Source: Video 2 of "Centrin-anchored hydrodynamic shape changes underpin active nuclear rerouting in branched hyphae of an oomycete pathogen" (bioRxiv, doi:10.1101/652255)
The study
The authors film fluorescently labelled nuclei in Phytophthora palmivora, a filamentous oomycete whose hyphae hold many nuclei in shared cytoplasm. They follow nuclei in germinating cysts, during plant infection and in axenic culture.

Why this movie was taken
It follows nuclei at the onset of root infection, when an encysted zoospore puts out a germ tube whose tip may swell into an appressorium (infection structure). Zoospores of transgenic strain LILI-td-NT were mounted in water with a Nicotiana benthamiana seedling. The strain expresses tdTomato in the cytoplasm and mTFP1 (a cyan fluorescent protein) in nuclei. The display colours are not stated; the frames shown also have a greyscale background that looks like transmitted light. Two movies of separate events play one after the other; the opening title card reads "Video 2A: P. palmivora root infection and appressorium differentiation". Confocal Z-stacks, shown as maximum projections, were taken every 5 min; frame number and time are printed. The clock probably restarts for the second part. Scale bar 20 µm.

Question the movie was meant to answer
Where are the nuclei and cytoplasm in the cyst and germ tube over time during an infection attempt, and does this differ between the two events?

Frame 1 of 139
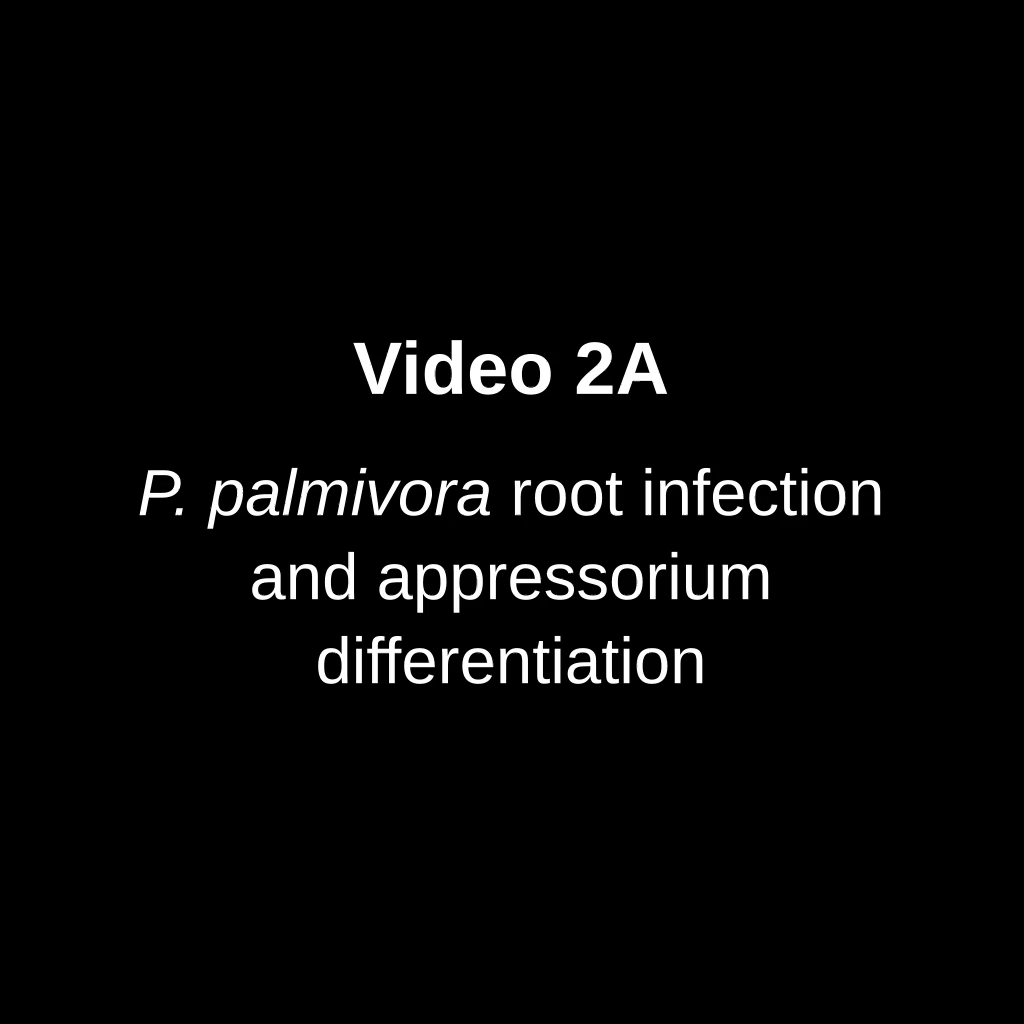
The system is a single infecting cell of Phytophthora palmivora meeting a Nicotiana benthamiana root. In Phytophthora generally, a wall-less swimming zoospore settles near a root, sheds its flagella and builds a wall to become a cyst. The cyst then extends a germ tube by polarised tip growth, fed largely from its own reserves. At a suitable site on the host surface the tube tip may stop elongating and swell into an appressorium, from which a narrow hypha enters the root. As the tube advances, cytoplasm typically moves forward with it and vacuole fills the spent cyst behind.

A zoospore usually carries one nucleus, so that nucleus must travel through a narrow tube to supply the invading front, and it may divide before or after it moves. Microtubules and actin probably carry or position it, but these markers cannot show the machinery. Nuclear mTFP1 will report where nuclei are and how many there are, while tdTomato will report where cytoplasm is retained or withdrawn. Comparing two events will test whether nuclei and cytoplasm always move together.

No cell is visible yet: this title card only announces root infection and appressorium differentiation, so the starting state remains unknown.

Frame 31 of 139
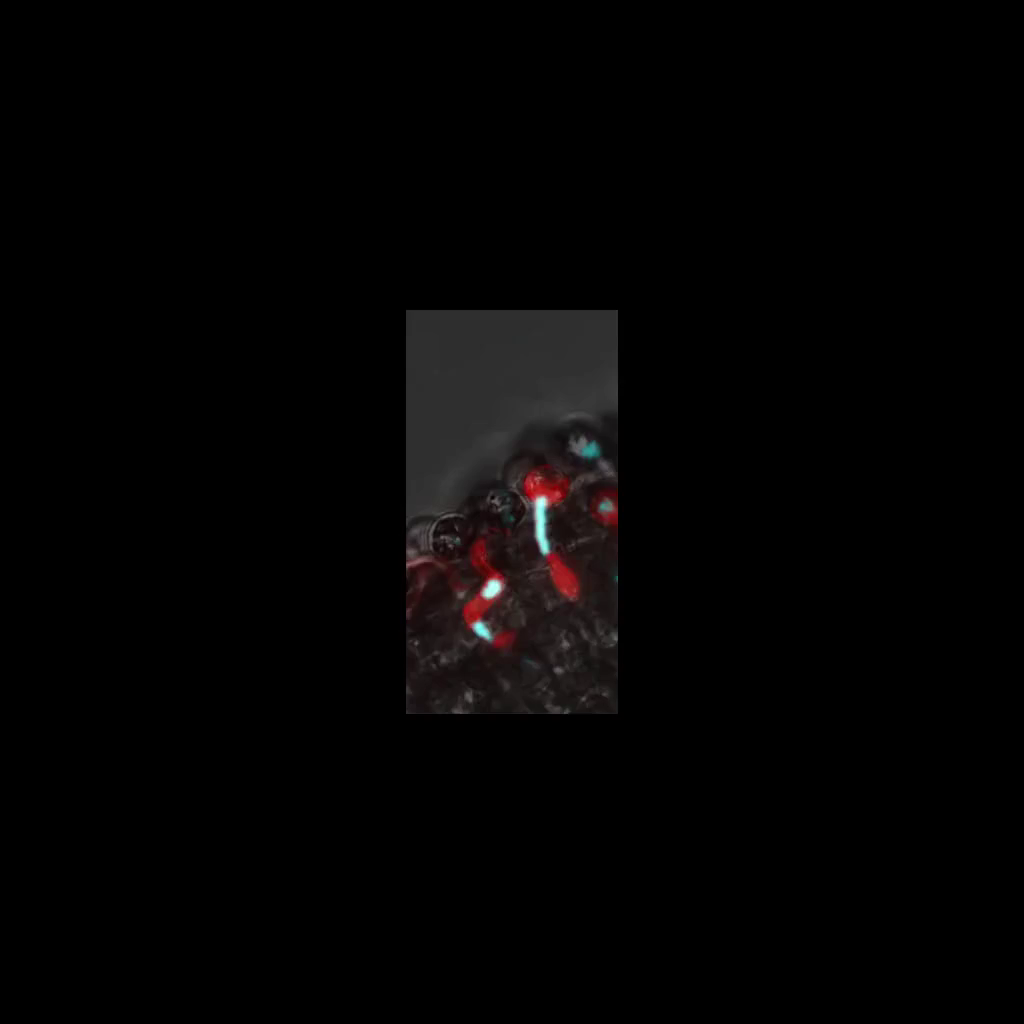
Several cysts have settled on the root surface, and at least one is already moving its contents toward the plant. In the central one, tdTomato still fills the round cyst, so cytoplasm has not drained from it, while the tip of its short germ tube is wider than the neck behind it, consistent with early appressorium swelling. The mTFP1 signal has left the cyst body and lies in the tube between cyst and tip, as a strand longer than the cyst is wide. This is probably a single nucleus squeezed to fit the narrow tube and perhaps pulled along it, though two nuclei end to end would look similar. Here, then, the nucleus has left before the cytoplasm has emptied out.

A neighbouring bent hypha carries two separate, compact nuclei, so division has probably already happened there. Another cyst at the edge of view still holds a compact nucleus. The cells are thus at different stages, but as this is the first view of them, movement is inferred, not yet seen.

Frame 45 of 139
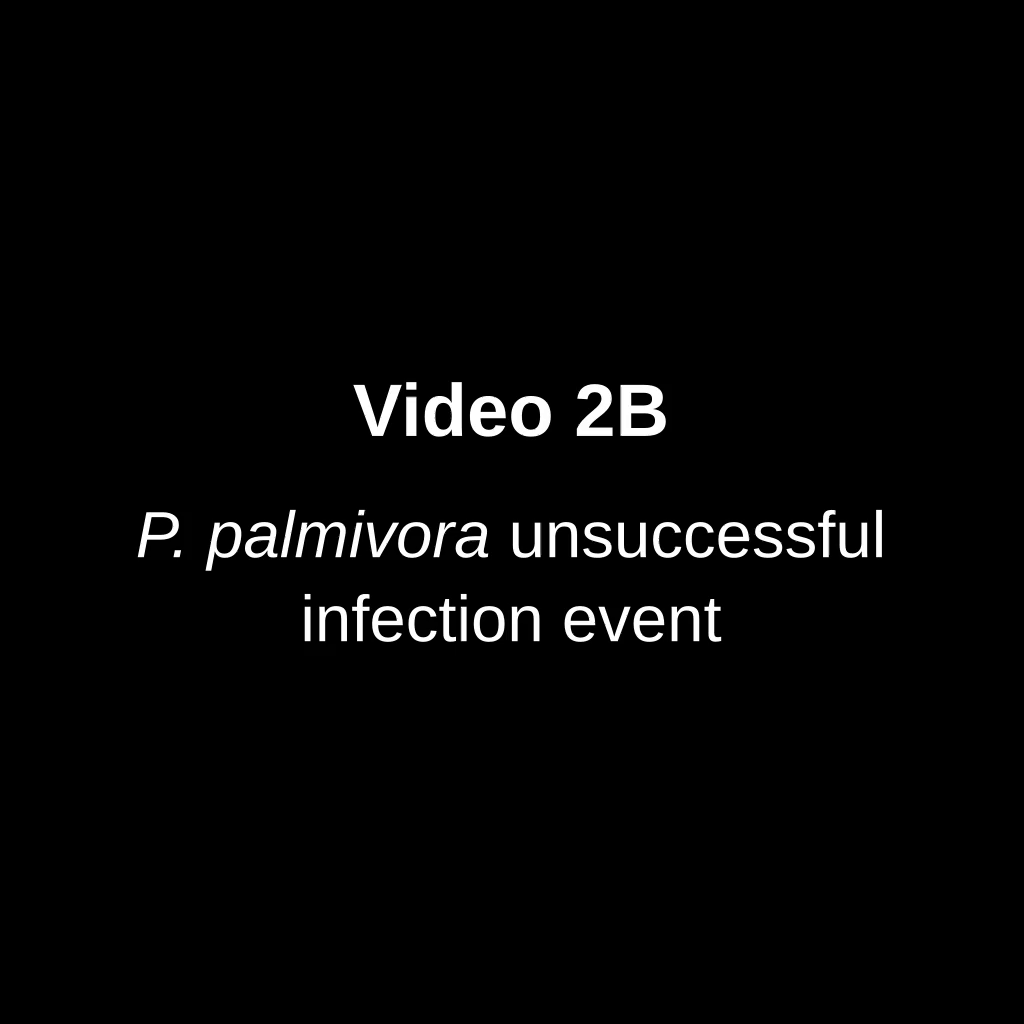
The central cell delivered its nucleus first and its cytoplasm afterwards. The mTFP1 strand moved down the germ tube and shortened at the entrance to the swollen tip, as expected if a nucleus relaxes on leaving a narrow passage. It then lengthened into a dumbbell and became two compact bodies within the swelling, so it probably divided there, although separation of two unresolved nuclei remains possible. Meanwhile tdTomato drained from the cyst, first leaving an uneven rim, then a remnant at its base, and finally almost nothing, while the swelling stayed filled. Vacuole expansion behind the cytoplasm probably helped push it forward. By the end the nucleus nearer the cyst is bright, while the one nearer the tip is smaller and dim but still distinct in the same place; it probably lies deeper.

The neighbouring hypha kept two nuclei while its rear emptied, so nuclei and cytoplasm collected near the front there too. Entry into a root cell is not resolved. The card now introduces an unsuccessful infection, which will test whether this forward transfer fails.

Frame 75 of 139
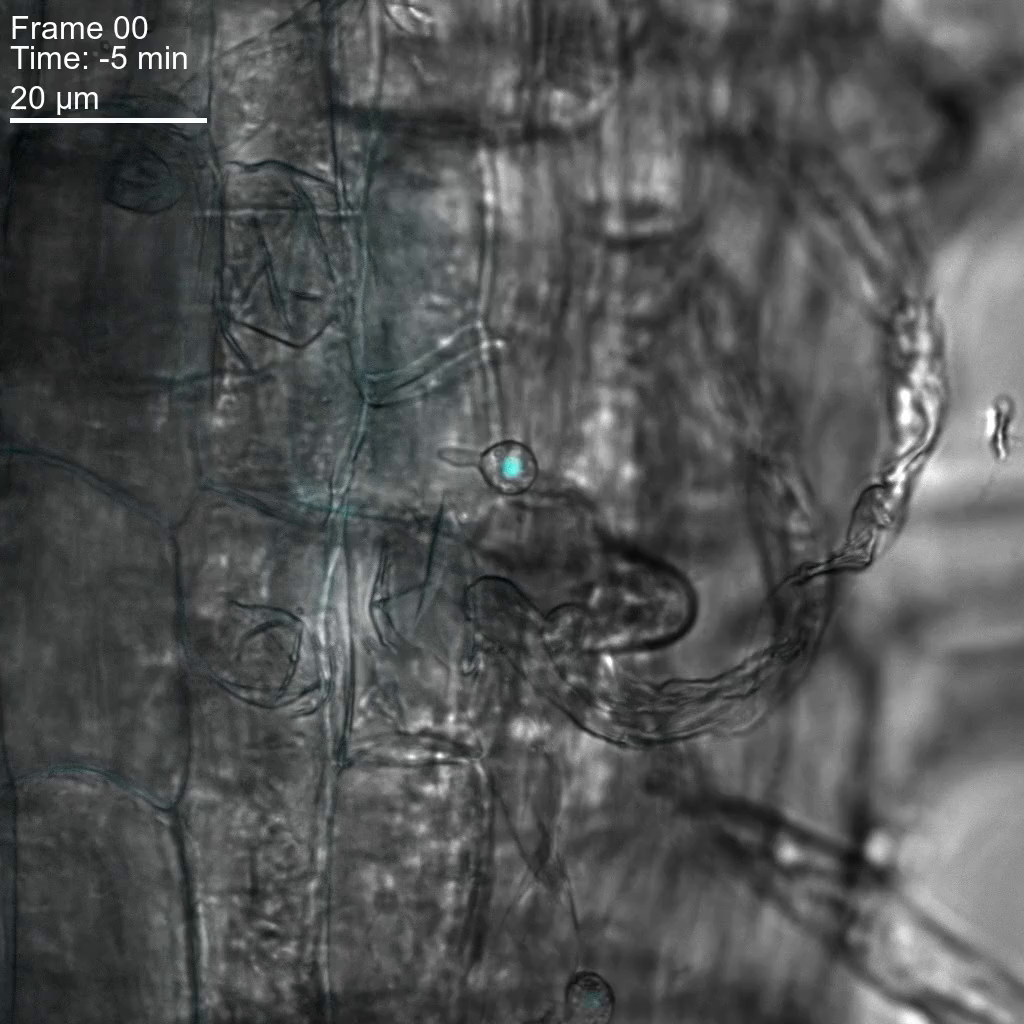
The second infection attempt begins earlier than our view of the first: the cyst has put out a germ tube, but its nucleus has not yet left. mTFP1 marks one compact, round nucleus near the middle of the cyst, while the slender tube, still shorter than the cyst is wide, holds none. This fits one nucleus per zoospore and shows that the tube can emerge before the nucleus enters it. Early tip growth probably runs on proteins, vesicles and wall material already made in the cyst.

The nucleus shows no stretching toward the tube, unlike the strand in the first event, so it is probably not yet being pulled or squeezed. The tip shows no clear appressorial swelling. No tdTomato is evident in this cyst, so the cytoplasm cannot be tracked yet. A second cyst at the edge of view has dimmer nuclear signal. Faint signal along root walls is probably plant autofluorescence. Nothing here yet shows why this infection fails.

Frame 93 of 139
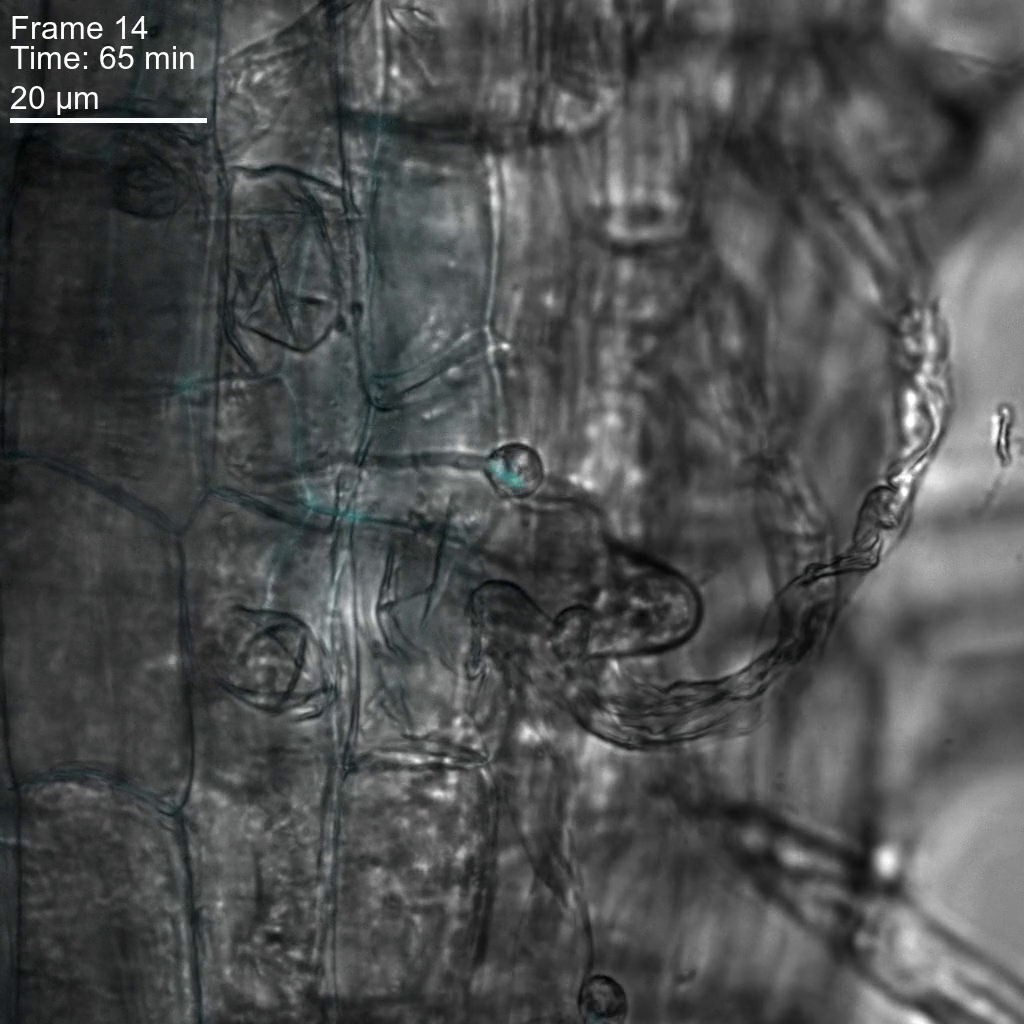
The germ tube keeps growing while its nucleus stays behind, so tip extension and nuclear departure are uncoupled here. From a stub, the tube has lengthened about fivefold to roughly 23 µm, passing a root cell wall on the way, although its tip is hard to trace among the plant walls and no appressorial swelling is clear. Growth is therefore probably still running on supplies exported from the cyst rather than on a nucleus nearby.

For most of the interval mTFP1 remains a compact spot in the cyst, shifting only slightly toward the tube side. In the last 10 to 15 minutes it dims and stretches into an uneven bar, about 3.6 µm long, with one end at the tube mouth. The nucleus may be starting to divide: in the study's movie of cysts germinating without infection, a cyst nucleus stretches toward the tube mouth in this way just before it splits in two. Being drawn into the neck, or pressed aside by an expanding vacuole, could look similar. It has not visibly entered the tube, unlike the first event. With tdTomato still not evident, cytoplasmic transfer cannot be judged.

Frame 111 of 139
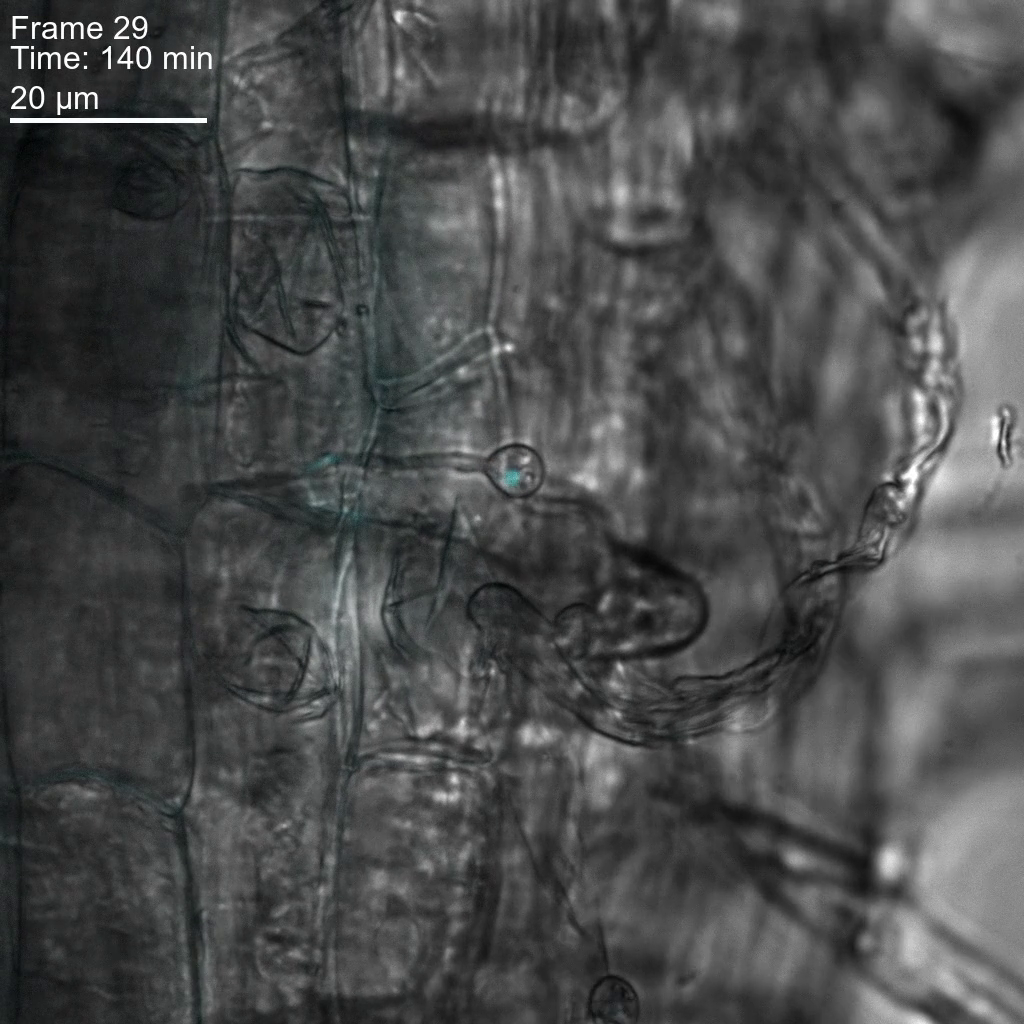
The nucleus has divided, and one daughter has entered the first germ tube while its sister stays in the cyst. At 85 min a narrow mTFP1 strand lies in the tube just outside a cyst that still holds a compact nucleus. Focus changes at that moment, so the split itself is not resolved, but the bar seen at 65 min was probably the dividing nucleus. The strand, about 5 µm long and 1 µm wide, travels tipward at about 0.6 µm/min until 100 min, then slows and by 115 min parks about 19 µm from its sister. Its stretched form suggests pulling or confinement. The cyst daughter meanwhile wanders, touching the tube mouth near 100 and 130 min and falling back each time.

The tube also kept growing: its tip reached a junction between root cell walls at about 80 min, roughly 27 µm from the cyst. A rounded dark body about 3 µm wide appears there from about 100 min. It is probably a swollen, appressorium-like tip, though unlabelled host material could look similar. No nucleus reaches it and no penetration is visible. tdTomato is still not evident, but rounded clear compartments in the cyst fit vacuoles.

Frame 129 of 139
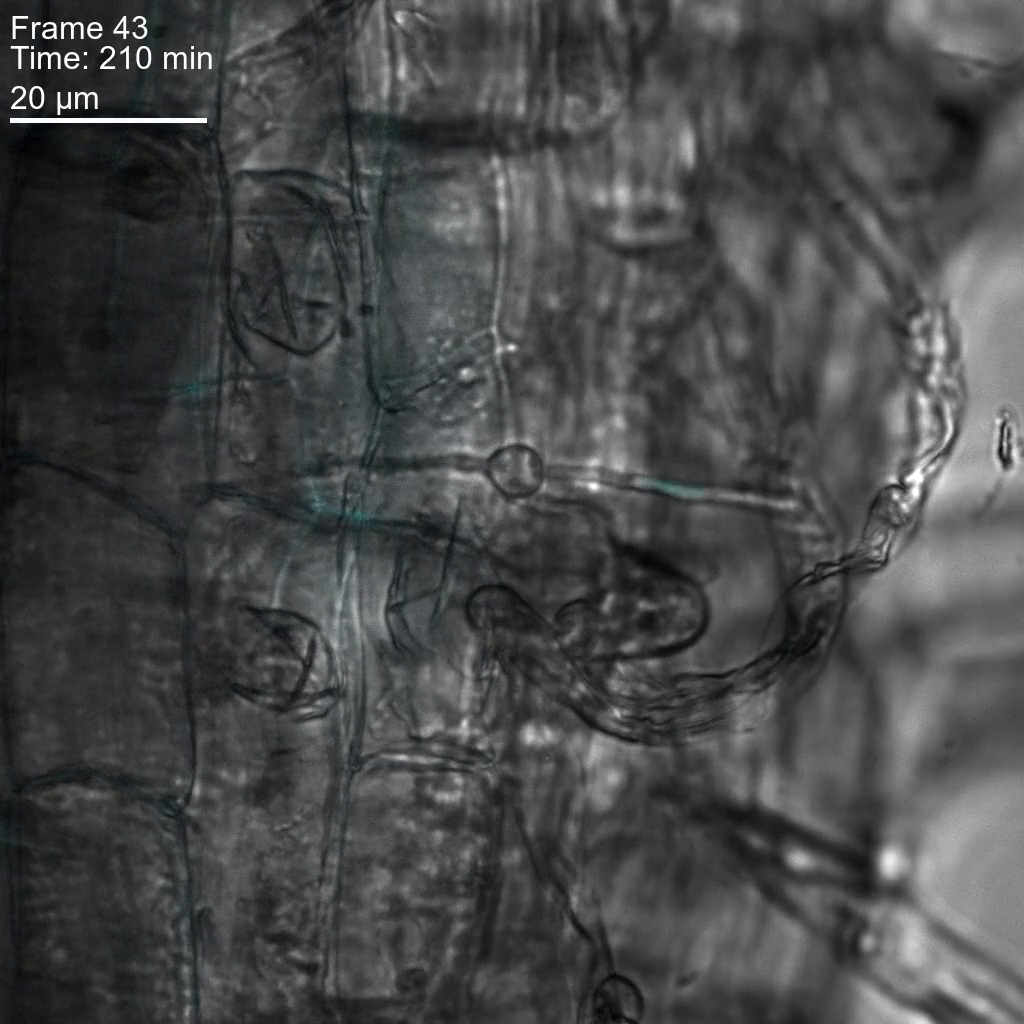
The cyst starts a second germ tube opposite the first and sends its remaining daughter nucleus into it. The new tube emerges by about 160 min and extends at nearly 0.5 µm/min, reaching about 27 µm; in the last 10 minutes it may slow, or its tip may be turning out of focus.

The nucleus again follows growth rather than leading it. By 170 min mTFP1 lies against the new tube's side of the cyst. At 190 min it sends a faint thread into the tube, and by 195 min the whole nucleus is inside as a strand nearly 8 µm long, so exit takes only minutes and squeezes it hard. From 200 to 210 min it advances almost 3 µm, with its centre about 13 µm behind the tip, perhaps through cytoskeletal pulling or bulk cytoplasmic flow.

The daughter in the first tube fades between 160 and 180 min, with a slight shift back toward the cyst, and is then no longer distinguishable. It may be withdrawing or leaving focus. The far part of that tube also loses its dark contents, which fits cytoplasm being recalled. So the first tube has probably been given up, but not the cell: division left a nucleus available for a second attempt. The cyst now shows no nuclear signal, tdTomato remains undetectable, and no appressorium is evident on the new tube.

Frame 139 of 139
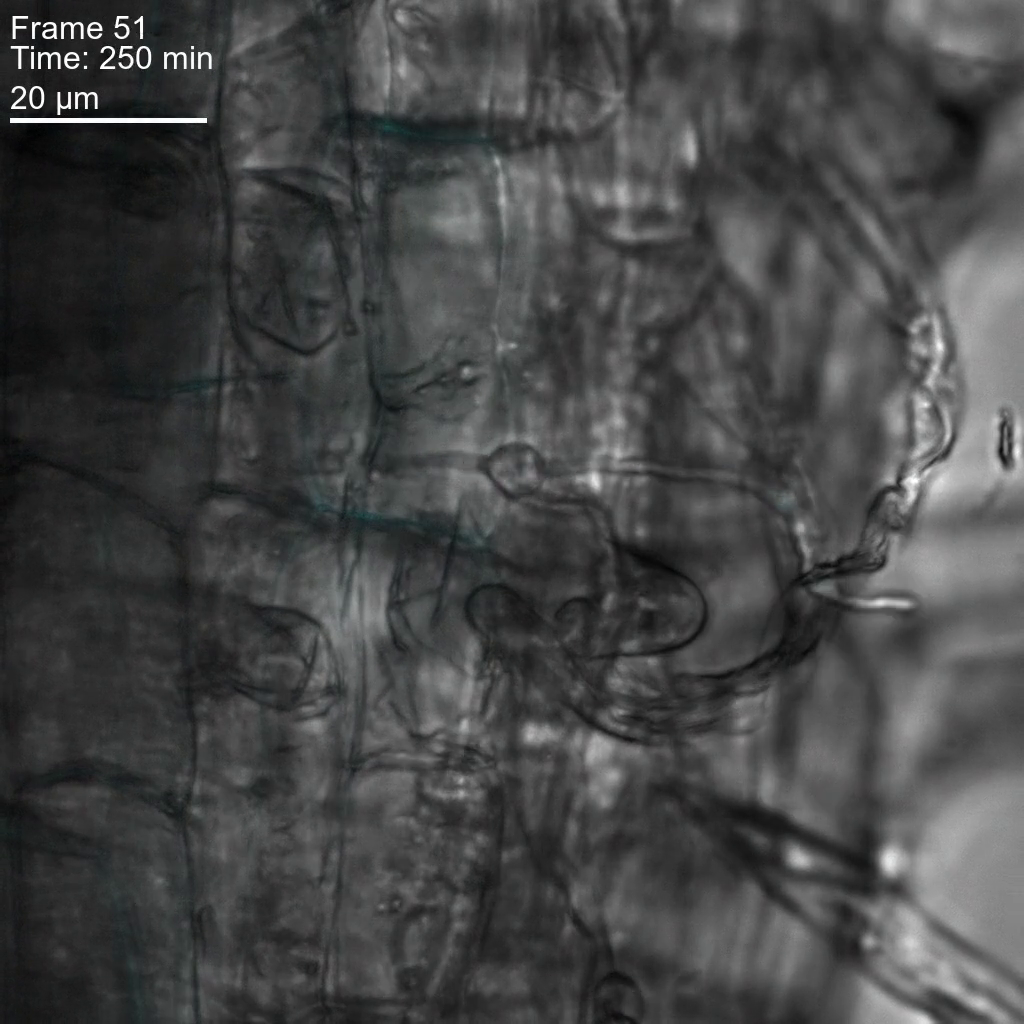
The second germ tube turns away from the root while a second nucleus reappears in the cyst behind it. The tube bends sharply near the root edge, and by 240 min a narrow tip emerges into the surrounding water, reaching about 48 µm in total with no appressorial swelling or visible penetration. Continuity is hard to trace through loose material, but tip timing fits steady growth near 0.5 µm/min, so the earlier apparent slowing was probably the turn.

The leading nucleus follows unevenly. It barely moves until 220 min, advances about 8 µm by 230 min, then stays near the bend as a dim, compact spot while the tip grows on. The distance from its centre to the tip rises from about 13 to 20 µm, so transport is probably intermittent, or the bend hinders it.

From 225 min, after a focus change, faint mTFP1 is again present in the cyst, which had looked empty since 195 min. The leading nucleus is in the second tube at the same time, so this is a separate body, most likely the sister withdrawn from the first tube, though its return was not seen. It shifts to the second tube's side and by 245 min extends a thread toward it, about 26 µm behind the leader; at 250 min it is too dim to detect. The first tube's nucleus was therefore probably recovered. Without detectable tdTomato, cytoplasmic transfer remains unresolved, as does why the tip lost the host.

